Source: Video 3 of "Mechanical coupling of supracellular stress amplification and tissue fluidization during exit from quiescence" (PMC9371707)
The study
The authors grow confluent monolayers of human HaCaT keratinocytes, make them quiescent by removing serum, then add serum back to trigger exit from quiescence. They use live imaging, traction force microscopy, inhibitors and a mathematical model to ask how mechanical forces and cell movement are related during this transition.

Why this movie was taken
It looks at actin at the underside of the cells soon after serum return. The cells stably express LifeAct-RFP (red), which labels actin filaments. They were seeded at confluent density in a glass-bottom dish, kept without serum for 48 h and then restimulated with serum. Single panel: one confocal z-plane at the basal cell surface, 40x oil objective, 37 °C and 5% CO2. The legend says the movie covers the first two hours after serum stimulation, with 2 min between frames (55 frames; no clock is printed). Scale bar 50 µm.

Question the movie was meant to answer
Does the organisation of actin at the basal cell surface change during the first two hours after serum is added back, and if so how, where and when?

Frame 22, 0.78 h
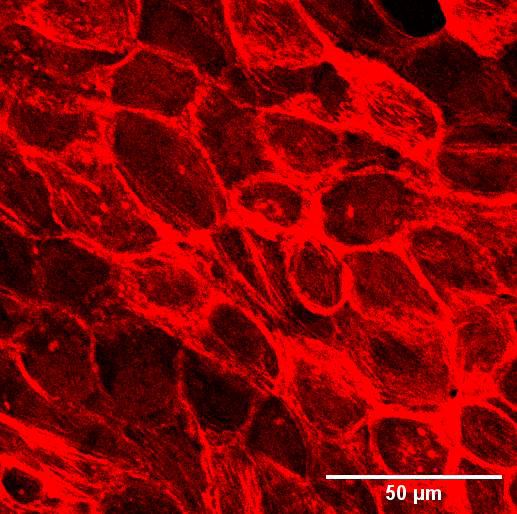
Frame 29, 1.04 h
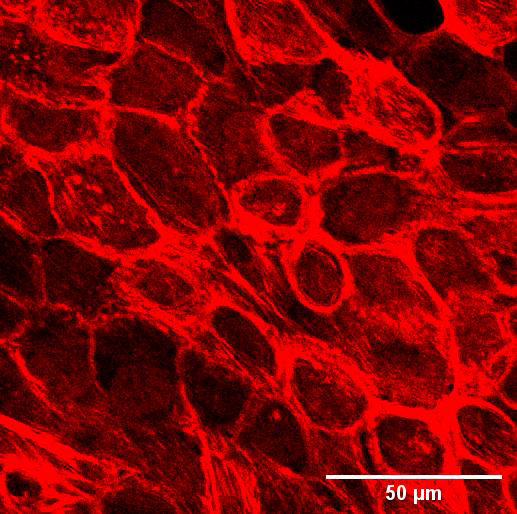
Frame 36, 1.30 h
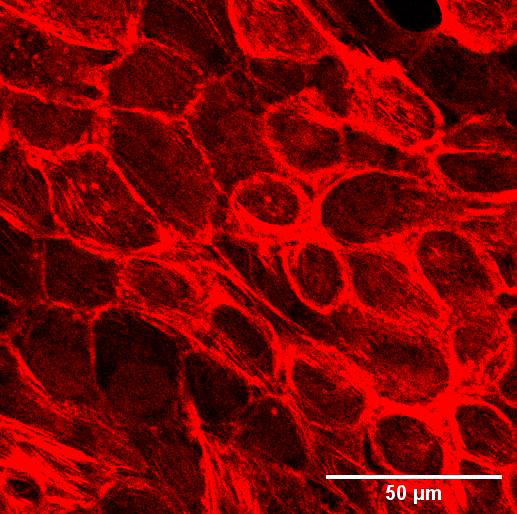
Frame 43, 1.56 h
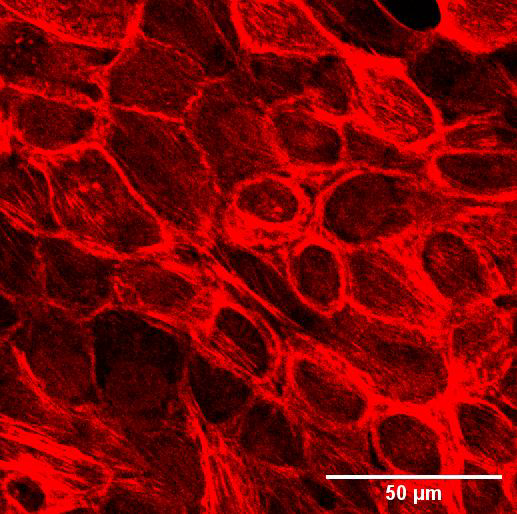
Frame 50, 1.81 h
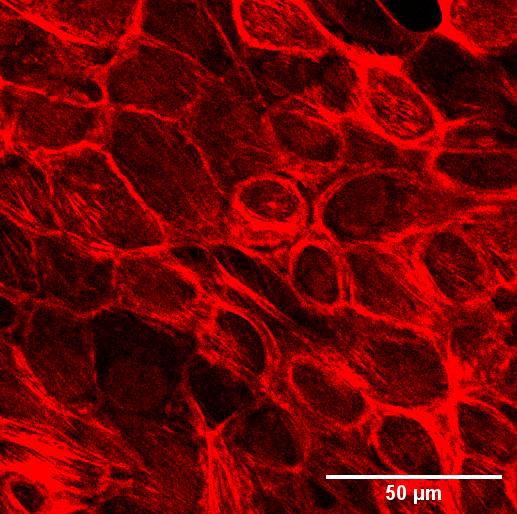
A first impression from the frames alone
Some 'marginal belts' may be actin rings around the nuclear footprint rather than cell-edge belts. By about 1.5-2.0 h these cells show a smooth ring around a dim oval. Where two rings face each other, a dark seam and extra actin lie between them, so at least some rings sit inside the true cell border. The ringed ovals are roughly 15-20 µm long by the scale bar, in the range of a keratinocyte nucleus or nuclear bulge. Keratinocytes could be clearing basal actin from under the nucleus and compacting it around it, which would change the reading of 'shared bands splitting'. A rise of the optical plane into the nuclear level would look similar.

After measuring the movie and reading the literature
Actin rings: the one testable ring misses the nucleus
After serum returns, dim ovals outlined by actin stand apart more clearly in 2 of 4 measured walls, but the likely nucleus could be seen in only 1 of 11 ovals, and there the actin ring lay about 4-8 micrometres outside it, so rings around nuclei are not shown and remain untested in the other cells.

The tests that would decide this, a membrane marker, a nuclear dye, a z-stack and a no-serum control, are absent from the released movie. What follows rests on one field and 11 ovals.

Confluent keratinocytes were given serum back while actin was filmed at their undersides. The first reader proposed that late smooth "belts" are rings around nuclei, with actin cleared from beneath.

The rings are real. By 1.5-2 h 2 of 4 measured walls between cells have opened into pairs 5-7 um apart, with a seam far brighter than a cell-free hole. The other two do not follow: one was double early and closed on the same measure, one is noisy. Most ovals had walls from the first frame.

The nuclear reading could be tested in 1 of 11 ovals. Averaging frames shows a pale disc inside the right oval, which I infer to be the nucleus because a similar disc lies inside a dark neighbouring cell. The ring lies 3.6-8.1 um outside it in all six sectors, although the upper and lower disc edges are weak. So that ring is not on the nuclear outline. For the other ten nothing decisive was seen. Three are close to nuclear size as measured in Movie S4, but the dark cell's disc is about 17 um across, so size excludes few others.

Clearing of actin beneath the ovals is not general. Interiors dim relative to the field in 6 of 11, brighten in 4 and stay flat in 1, though fine texture falls clearly in 8. That fall fits the paper's own report of vanishing foci. At least two ovals carry stress fibres late.

Focus was the reader's own alternative. Contrast of the dark cell's disc rises from 1.13 to 2.03 alongside two seams, and Movie S4 shows foci fading as nuclei brighten. But one seam runs the other way, only two of four sector series rise clearly, one falls, and disc edges move inward. Focus may contribute; it is not shown to cause the effect.

I favour belts at or near the cell edge (about 55%) over nuclear rings (about 20%). Why the walls part is untested. The nearest opened work is the perinuclear rim of migrating melanoma cells; basal border actin is known in HaCaT sheets. The source text and the figures viewed do not mention these rings. Its methods say the cells carry labelled H2B: showing that channel, if recorded, would settle the matter cheaply.

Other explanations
1. Actin compacted around the nucleus, about 20%, mainly for the left, small and below-centre ovals. For: size match; in Movie S4 2 LifeAct-positive cells have an actin peak 1-2 um outside H2B, though that may be the edge of a narrow cell. Against: 1 of 1 testable oval has a 4-8 um gap; left oval about as small at the start; interior dimming in only 6 of 11.
2. Focus rise creating the whole effect, about 10%. For: dark-cell contrast rises; it tracks two seams (r = 0.81, 0.90); in Movie S4 foci and spikes fade as H2B brightens. Against: a third seam r = -0.65, a fourth 0.55; only two of four sector series rise clearly; disc edges move inward; interiors brighten in 4 of 11; basal fibres persist in at least 2 ovals; sharpness kept.
3. Different causes in different cells (edge belt, nuclear ring, stress fibres), about 13%. For: walls and interiors behave differently. Against: no marker to sort them.
4. Bleaching or loss of saturation revealing an existing double wall, about 2%. For: saturation 6% to 2%. Against: wall peaks stay above 200 while the seam falls to 76-91.
Belt retraction from the border is a mechanism within the best explanation and is untested.

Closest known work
Nearest opened: PMC7598699: melanoma cells induced to migrate by wounding gain a long-lived perinuclear actin rim, seen from 30 min. Same: timescale and exit from a confluent state. Differs: wound not serum, fixed cells, not keratinocytes, and the rim lies at the nucleus, whereas the 1 testable ring here does not.
PMC12868199 (opened): such rims last 1-5 min in some cells, hours in others.
PMC5390311 (opened): HaCaT sheets; RhoA activation with CN03 builds junctions and F-actin on basal cell borders, the nearest support for edge belts; fixed at 6 h.
PMC7140442 (opened): EGF fragments circumferential actin bundles within 5-15 min in liver epithelial cells; here walls persist.
PMC9371707 (source, opened): same movie; foci loss only.
PMC5140269 and PMC7877910 (openings only): fast calcium-driven actin reset; stress fibres assembled beneath the nucleus.
Left as new: only that 2 of 4 walls between ringed cells open into pairs over about 1-2 h, cause unknown.

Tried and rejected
Searching for nuclear discs in the left, small, below-centre and lower ovals: none usable. Disc/rim contrast over time in the right oval by fixed boxes: no clear trend, 1.36 first to 1.39 last, noisy and confounded by foci; by sectors one side rises and the other falls. Green and blue values as hidden H2B signal: nothing usable. Ray-cast outlines: wrong in places, including the small oval at late frames and foci at early frames. Movie S4 actin profiles: unreliable where the white channel saturates red; LifeAct-negative cells gave flat profiles of a few grey levels, as a negative control should. Sharpness: no sign of defocus. My first draft called the effect an artefact of focus; the added sector test did not support that and it was withdrawn.

